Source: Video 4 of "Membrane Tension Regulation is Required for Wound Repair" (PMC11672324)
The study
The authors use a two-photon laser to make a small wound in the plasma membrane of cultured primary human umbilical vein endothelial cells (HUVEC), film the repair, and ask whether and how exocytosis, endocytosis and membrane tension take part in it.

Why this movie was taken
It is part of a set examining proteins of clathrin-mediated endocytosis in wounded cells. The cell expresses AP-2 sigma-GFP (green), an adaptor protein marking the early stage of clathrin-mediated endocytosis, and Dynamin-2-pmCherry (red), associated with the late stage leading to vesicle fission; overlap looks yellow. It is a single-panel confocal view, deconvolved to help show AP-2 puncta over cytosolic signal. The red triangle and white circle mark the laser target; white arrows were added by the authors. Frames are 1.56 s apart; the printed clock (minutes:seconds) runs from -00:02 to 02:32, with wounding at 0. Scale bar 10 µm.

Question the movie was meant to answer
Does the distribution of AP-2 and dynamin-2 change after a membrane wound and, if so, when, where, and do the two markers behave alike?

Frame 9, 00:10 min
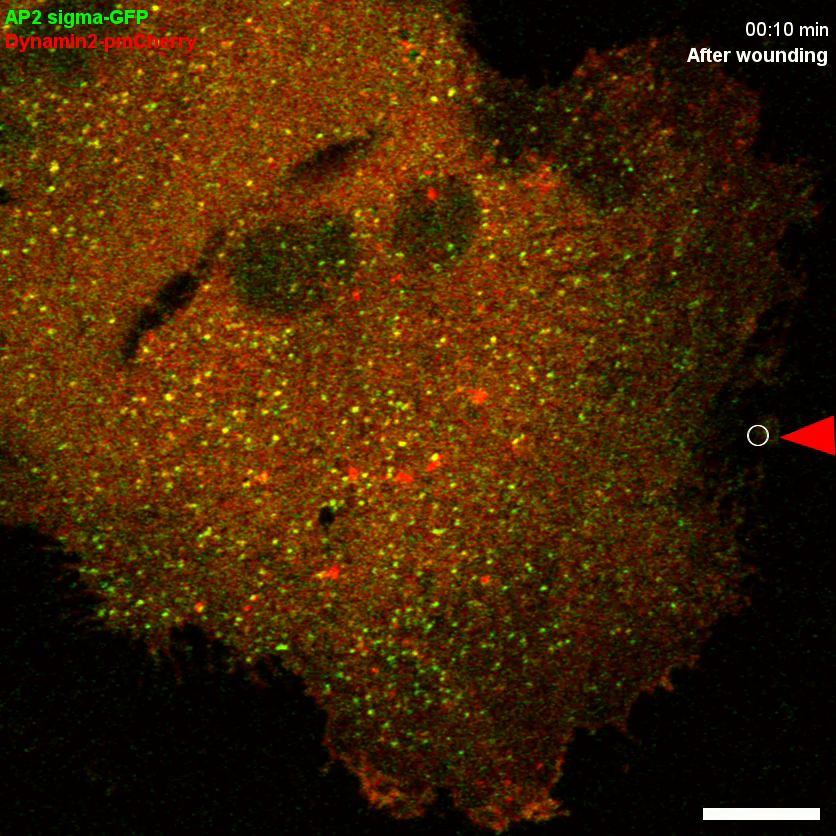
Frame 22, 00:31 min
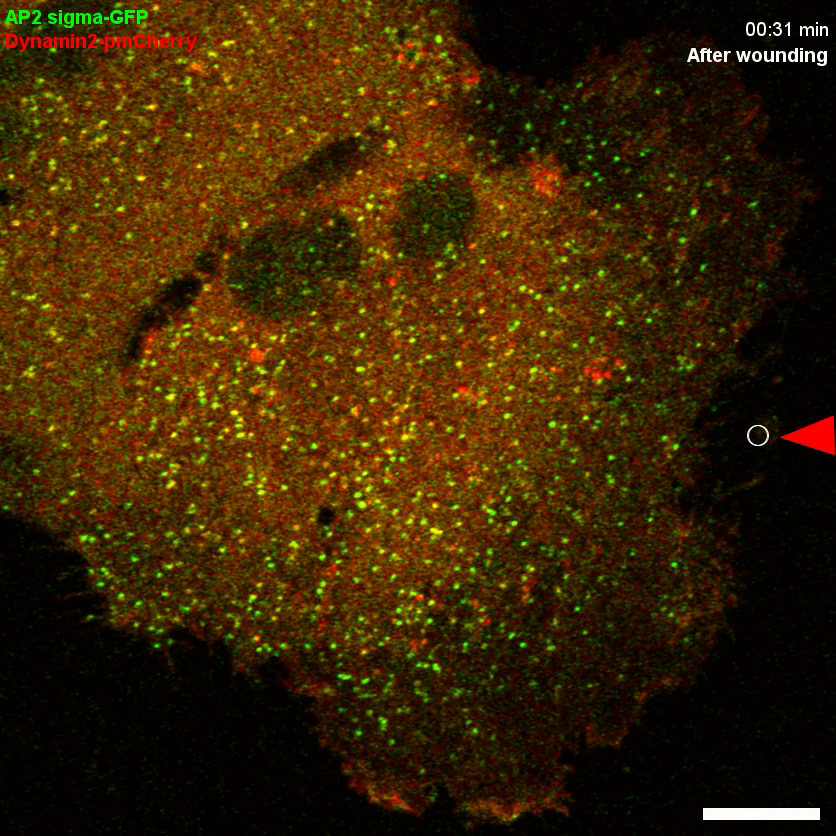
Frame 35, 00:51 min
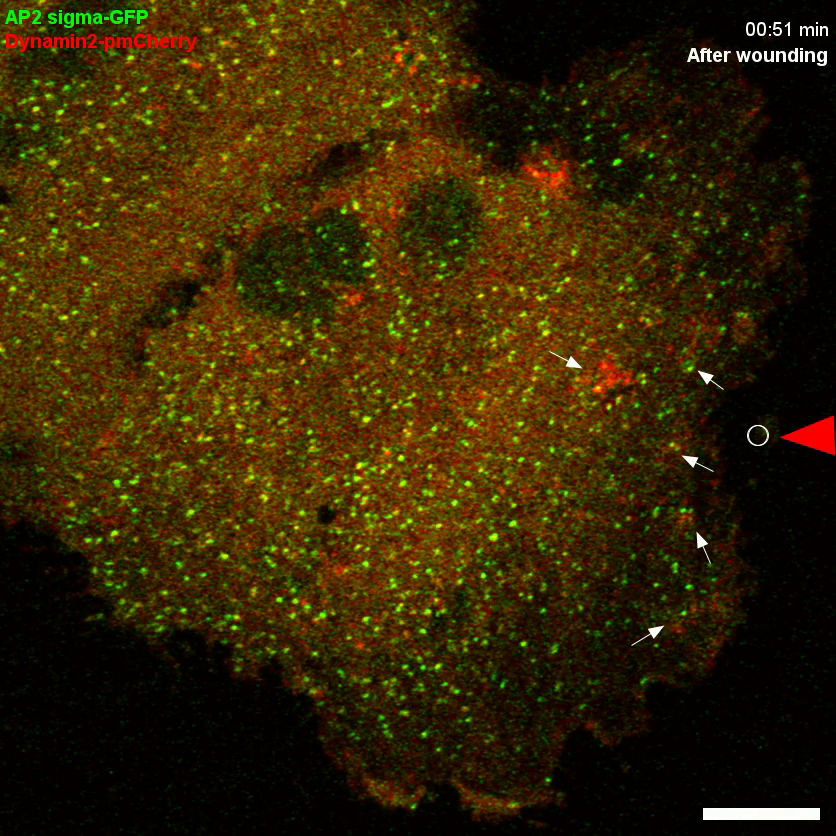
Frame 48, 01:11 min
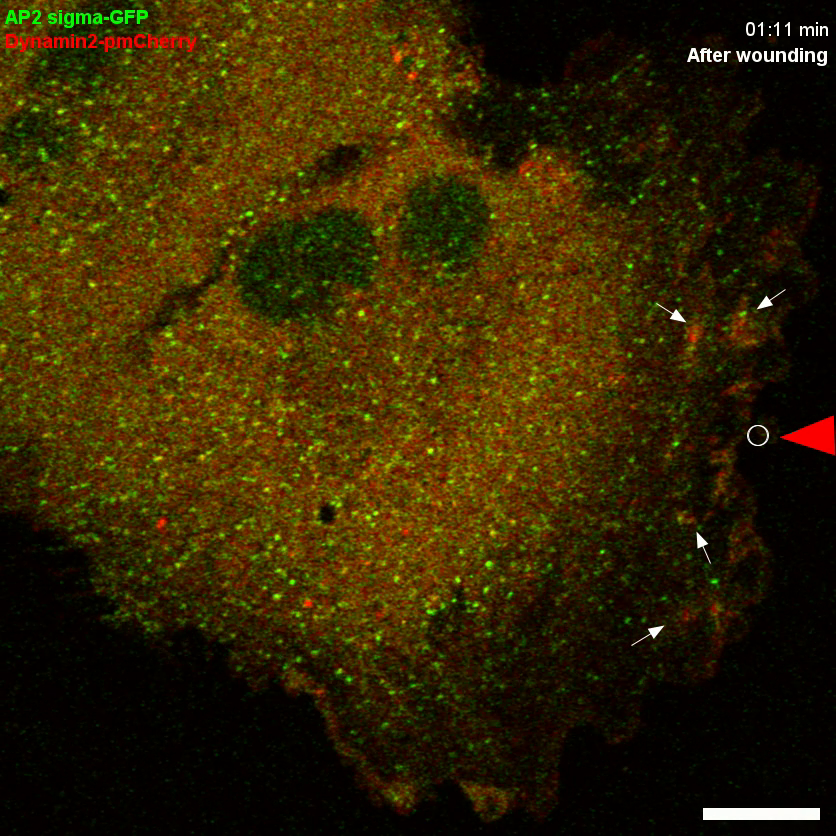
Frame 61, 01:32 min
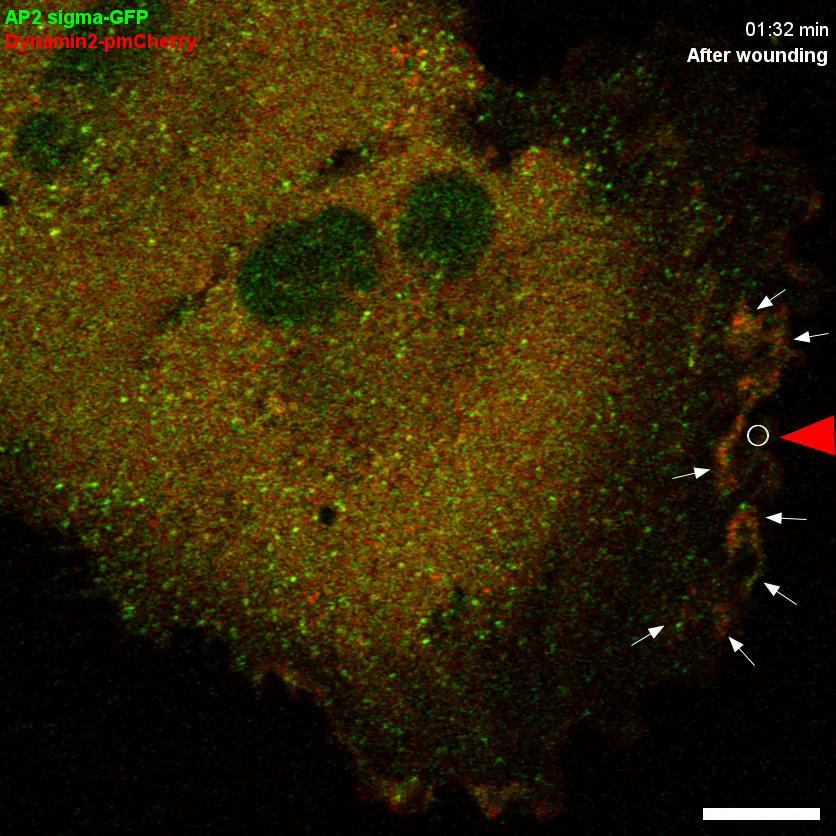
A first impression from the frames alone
New dynamin-2 sites appear in an order that runs from the cell interior toward the wound. The first AP-2-poor dynamin-2 patches form roughly 24-35 µm from the target at about 6-10 s. A cluster about 14 µm away grows from about 20 s. Small lamellar spots about 6-10 µm away appear from about 40 s, bands about 3 µm away from 60-65 s, and the target itself is covered by 146 s. Individual sites stay put and fade in place, so this is successive assembly rather than transport of one structure. The notes describe these steps separately. As one sequence they suggest a permissive zone that closes in on the wound, for example as high calcium or cortical actin loss retreats toward the hole (inference). A rising focal plane from about 60 s could exaggerate the later, margin-based part but not the order of the first 55 s.

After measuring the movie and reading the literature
Dynamin gathers closest to the wound last
In this wounded cell, and clearly in only one of five other movies opened, spots of dynamin-2 peaked later the closer they lay to the wound, an order the authors already note; earlier patches deep in the cell showed no such order.

A laser wound in an endothelial cell usually seals in about half a minute; the source paper reports that endocytic proteins then gather near it. The first reader saw dynamin-2 sites start deep in the cell and then ever nearer the wound, as one inward-moving zone.

What speaks against that comes first. The early interior patches show no order (8 patches, rho -0.10). AP-2-corrected patches starting by 56 s show none either (rho -0.11, n 23), though small spots within 30 µm do (rho -0.43, n 53). Far patches keep starting until about 140 s. Imaginary targets elsewhere on the cell edge gave as steep a slope in 30% of 33 cases. A calcium or actin reporter, z-stacks and unwounded films would be needed; none was available.

The separate steps are mostly there. Of seven early patches traced, six were new and one was already present; in four of the six green stayed flat, and in two it rose weakly. A cluster 14 µm away grows from 20 s and fades after about a minute. The strip beside the target is dark until about 50 s and bright by 145 s, but the cell had withdrawn from it early on (area 0.21 of the start at 30 s). Ring by ring, coverage peaks at 20, 34, 41, 47, 67 and 73 s from 26 to 6 µm, six of six in order, although mean times are not.

Among five other movies, one shows the gradient clearly: S2, with mean times 42 to 118 s, steeper than 26 of 26 imaginary targets. S6 shows it only in four inner rings. Three amphiphysin movies do not.

My reading is two overlapping events: scattered early patches, then recruitment that ends on the regrowing margin. That is seen; its cause is untested. Rebuilding of the wound side is my inference, and the paper says late endocytosis follows calcium's return to rest, which does not favour high calcium as the moving zone.

The late order is in the source paper: a 'wave-pattern' in the text and colour-coded images whose caption says puncta near the wound form later. Its averaged heatmaps show no clear outer lead. This cell is Fig S2G, shown only from 1:07 on. The early patches are not in the parts I read, which say dynamin-2 does not change during resealing; but they are clear in no other movie, and a simpler count here shows no early excess. Wound-directed protein waves are already known for annexins and S100A11. I score this low.

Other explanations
(a) Chance order among patches: for, pseudo-target 0.30, threshold-dependent rho, 4 of 5 other movies without a significant gradient; against, S2. About 0.25 for this movie. (b) Availability and focus: the near-target lamella collapses and returns, margin brightens in both colours, red falls over the nucleus; against, rings from 8 µm out keep full measured area while peak times still run 67 to 20 s. About 0.2 as the whole explanation, higher for the <4 µm step. (c) One front from deep cell to wound, as the reader proposed: against, unordered early patches, and far patches continuing to about 140 s. About 0.1. (d) Retreating high calcium or actin loss: a cause for (c), untested here.

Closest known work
PMC11672324 (source, opened): same late, wound-near, wave-like Dyn2/Amph1 puncta, with those near the wound later. Left as new: a ring-by-ring timing in two Dyn2 cells and the early interior AP-2-poor patches in one cell. PMC9527316 (opened, passages): wound-directed waves of S100A11 and annexins within seconds in endothelial cells, with static short-lived puncta in the wavefront; other proteins, faster. PMC10161044 (opened, passages): wound-evoked calcium wave and early endosome loss in HUVEC; not dynamin. PMC8877144 and PMC10667805 (abstracts only): annexin waves in muscle cells; focal injury inhibits endocytosis.

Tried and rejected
One onset-distance correlation for all patches: depends on threshold and detector. No repeated frames found. First pseudo-target script returned nothing; rerun lighter at half resolution. Edge-position readout in a check stuck at its limit and unused. Authors' arrows were masked, hiding some near-wound pixels; S6 target set from the triangle, so its distances are approximate. A check printout was cut before S3 and S5 correlations. Patches were measured in fixed disks, not tracked, so lack of movement is by eye.

